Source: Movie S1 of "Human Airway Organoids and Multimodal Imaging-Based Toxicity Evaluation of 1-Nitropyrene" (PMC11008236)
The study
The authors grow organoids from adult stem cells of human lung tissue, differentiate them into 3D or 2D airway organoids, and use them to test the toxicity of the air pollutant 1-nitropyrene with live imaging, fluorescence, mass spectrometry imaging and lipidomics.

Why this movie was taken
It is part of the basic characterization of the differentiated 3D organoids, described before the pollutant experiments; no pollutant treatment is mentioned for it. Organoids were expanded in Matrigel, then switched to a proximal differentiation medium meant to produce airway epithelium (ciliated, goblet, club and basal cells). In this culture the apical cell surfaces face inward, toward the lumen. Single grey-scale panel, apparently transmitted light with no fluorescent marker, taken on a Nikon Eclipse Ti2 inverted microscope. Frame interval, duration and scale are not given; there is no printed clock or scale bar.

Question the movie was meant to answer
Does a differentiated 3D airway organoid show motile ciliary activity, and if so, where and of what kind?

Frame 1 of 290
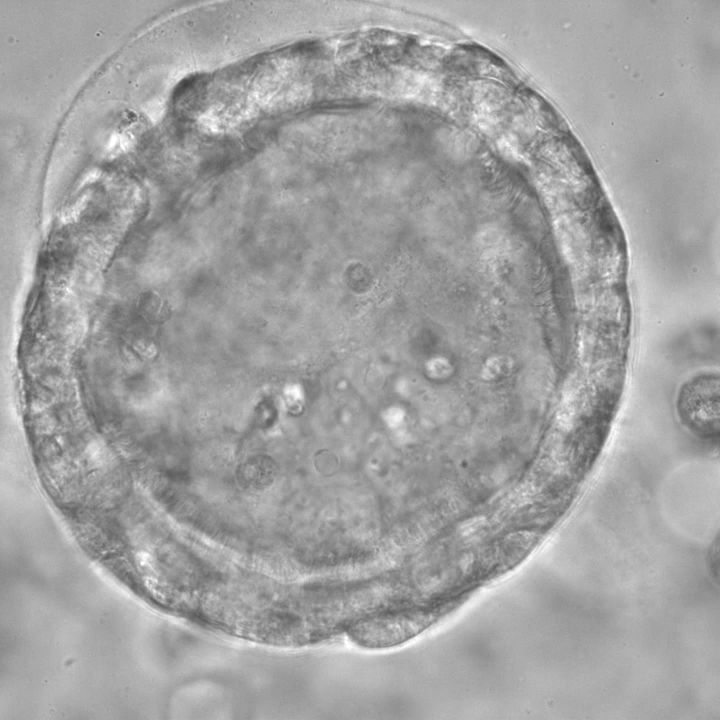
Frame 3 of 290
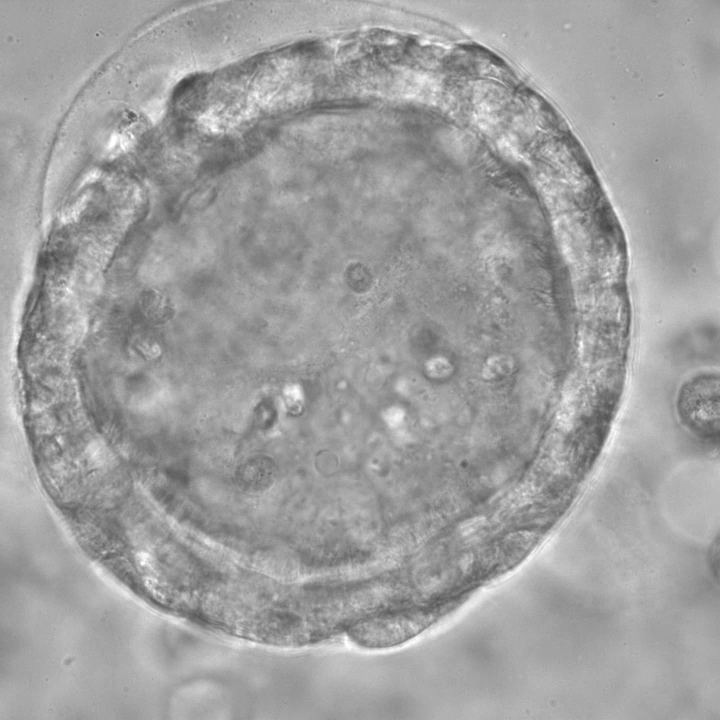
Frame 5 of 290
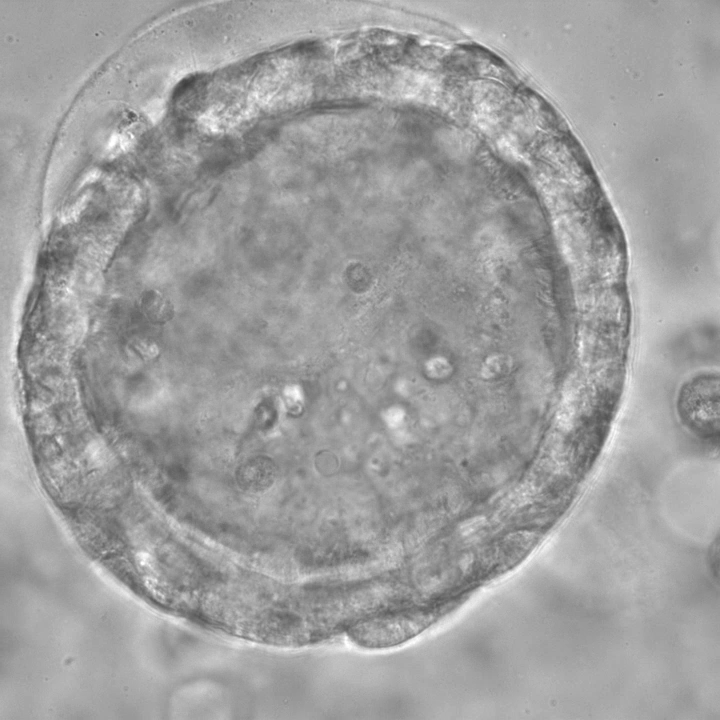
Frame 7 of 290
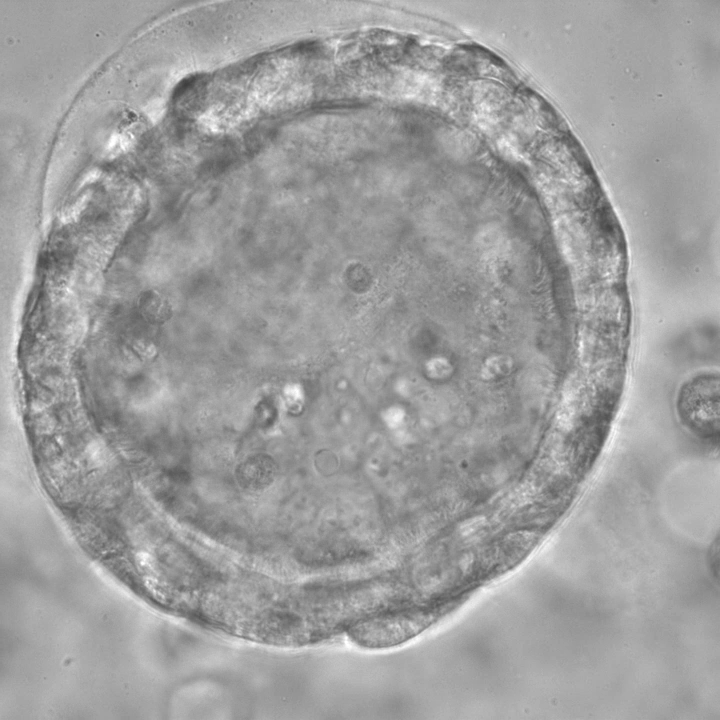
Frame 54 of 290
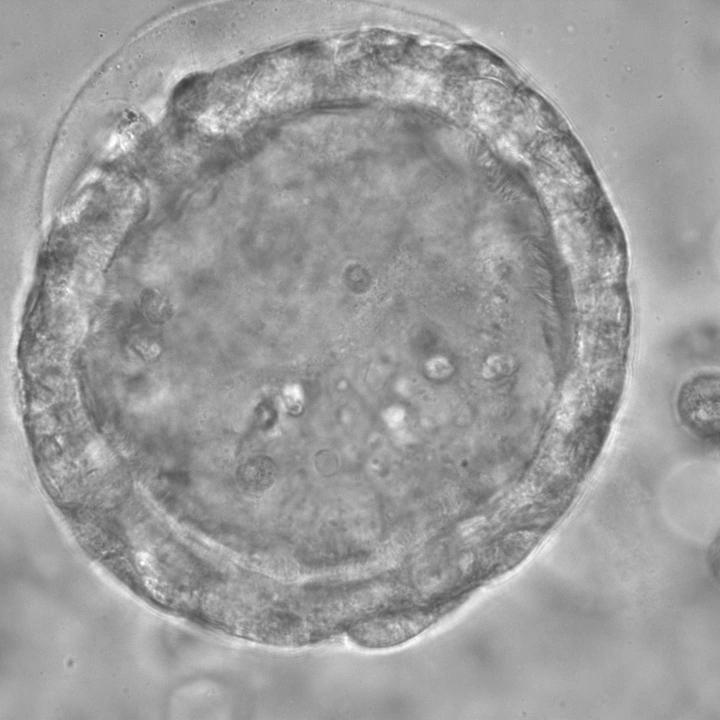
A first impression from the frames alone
The lumen is split into a creeping region and a region that rocks but always returns. Seen: faint upper-left material creeps toward the left wall by about a quarter of the central body's width and the central body by about one-seventh, while the adjacent granules and the lower bright clumps and ring end where they began. Inference: the lumen is not one fluid. An elastic, mucin-like gel or tethered raft may sit beside yielding material, with a narrow shear boundary. Cilia on one epithelium would then face different loads. Objects at different depths could mimic this boundary.

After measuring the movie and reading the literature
Organoid contents shake together, but only one pocket creeps
Inside one miniature human airway, material on both sides of a narrow boundary shakes together, apparently driven by the beating cilia, yet on one side it slowly creeps and turns a floating body while on the other it always returns to its place.

What cannot be tested comes first. This is one organoid in one movie, without scale, clock, depth series or mucin stain; Movie S2 is a flat monolayer. The cause of the pattern is therefore inferred.

The pattern itself is real. The lumen holds rounded bodies, probably shed dead cells, since control organoids in the paper contain them. After duplicate images are removed (162 distinct of 290), the wall moves less than 0.1 px, while the central body travels 5.3 px and texture to its left 10.2 px at constant speed. Granules touching the body, and six of six bodies below, end within about half a pixel of their start and do not wander. Of 132 sites, 54 creep by more than 3 px and 62 move less than 1 px. The one line measured across the boundary falls from moving to nearly still in one body diameter. The creeping zone is an island, not the whole upper-left half, and a clump at the left wall moves the other way.

The new test is rocking. It is equally large on both sides. Pairs of sites 30-50 px apart across the boundary rock together (median r 0.73; 34 of 39 above 0.5), as well as pairs within the creeping (0.66) or still side (0.80). So fast motion ignores the boundary and slow motion does not. Away from the central body the link is patchier: 80 of 125 pairs exceed 0.5. One texture patch was in step with the body along the drift but not across it, and two lower bodies rocked in reverse.

The body at the boundary turns 12 degrees; five of six still bodies turn about 1 degree or less, one 2.4. I first took this as free rolling in shear. But the turn exceeds twice the local half-vorticity, and its fixed point lies in the granule patch, so a body tethered to the granules fits as well.

A held, cohesive part beside yielding content is my preferred account (0.5). Contents at different depths (0.3) remain serious: focus differs, fine and coarse texture part ways in places, and flow converges. Plain viscous flow with stagnant zones (0.18) also gives shared rocking. Elasticity, mucin and unequal ciliary load are unproved.

The paper says only that cilia beat. The nearest opened paper, PMC8647008, reports luminal mucosal spin in airway organoids. What remains is the split lumen whose boundary passes rocking but not creep. A z-stack, timed frames and a mucolytic would decide.

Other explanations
(a) Different depths: still bodies softly attached near roof or floor, smear at another height. Probability 0.3. For: smear is softer in focus (fine/coarse 0.31; granules 0.60-0.78); coarse and fine texture move differently in the upper-left of the island; flow converges at its left end, so there is out-of-plane motion. Against: central body (0.40) and granules are both fairly sharp and adjacent, yet one moves 5.3 and the other 0.5 px; still bodies rock 5-30 times more than the wall, so they are not rigid on epithelium; rocking does not notice the boundary. The body's turn argues for a gradient or pivot at its own depth, but does not exclude the rival elsewhere along the boundary.
(b) One viscous fluid, uneven cilia-driven swirl with stagnant zones. Probability 0.18. For: linear drift, left clump moving the other way, shared rocking. Against: 6 of 6 lower bodies do not wander; the fall to near rest within one body diameter is sharp for slow smooth flow.
(c) Stage drift, focus change or duplicated frames. Probability 0.02. Against: still wall, deduplication, S2 control.

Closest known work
Nearest: PMC8647008 (opened, passages): airway organoids; luminal 'mucosal spin/swirl' used as a readout, absent in four of four PCD patients. Same: cilia-driven luminal content in a closed organoid. Left as new: creeping and returning zones in one lumen, and rocking shared across their boundary.
PMC5799192 (opened, passages): 2D bronchial cultures; mucus swirls, often rotating as a rigid body; beads immobile where cilia are lacking. Differs: open culture, no internal shear boundary described in what I read.
PMC13598651 (opened, passages): gastric organoid lumen is viscoelastic and heterogeneous by bead microrheology. Differs: stomach, no cilia.
PMC9060506 and PMC5596833 (opened, passages): elastic mucus strands recoil in CF pigs; MUC5AC proposed to anchor bundles in piglet trachea. Differs: tissue and scale.
PMC10127040 (opened, passages): same type of lung/airway organoid culture; beating cilia only.
PMC6376275: tried, not available.

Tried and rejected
Hidden drift beneath the still zone: a planted drifting texture was recovered at 50% amplitude (fraction 0.46-0.55), weakly at 25% (0.37-0.39), against 0.26 untouched; at 12% not separable. A strong hidden drift is excluded, a faint one is not. A small patch near (460,510) also showed coherent change and was not followed up.
Free shear-rolling of the central body, my first reading, is withdrawn as proof: a pivot at the granules fits too.
Single-pair rocking was mixed and was replaced as main evidence by the 132-site test. Smear2 and smear_edge tracks hop and are unused. Coherence on free axes has arbitrary sign. First displacement script failed, rewritten. Beat frequency is not given: no clock, and ~4 images per cycle may be aliased.

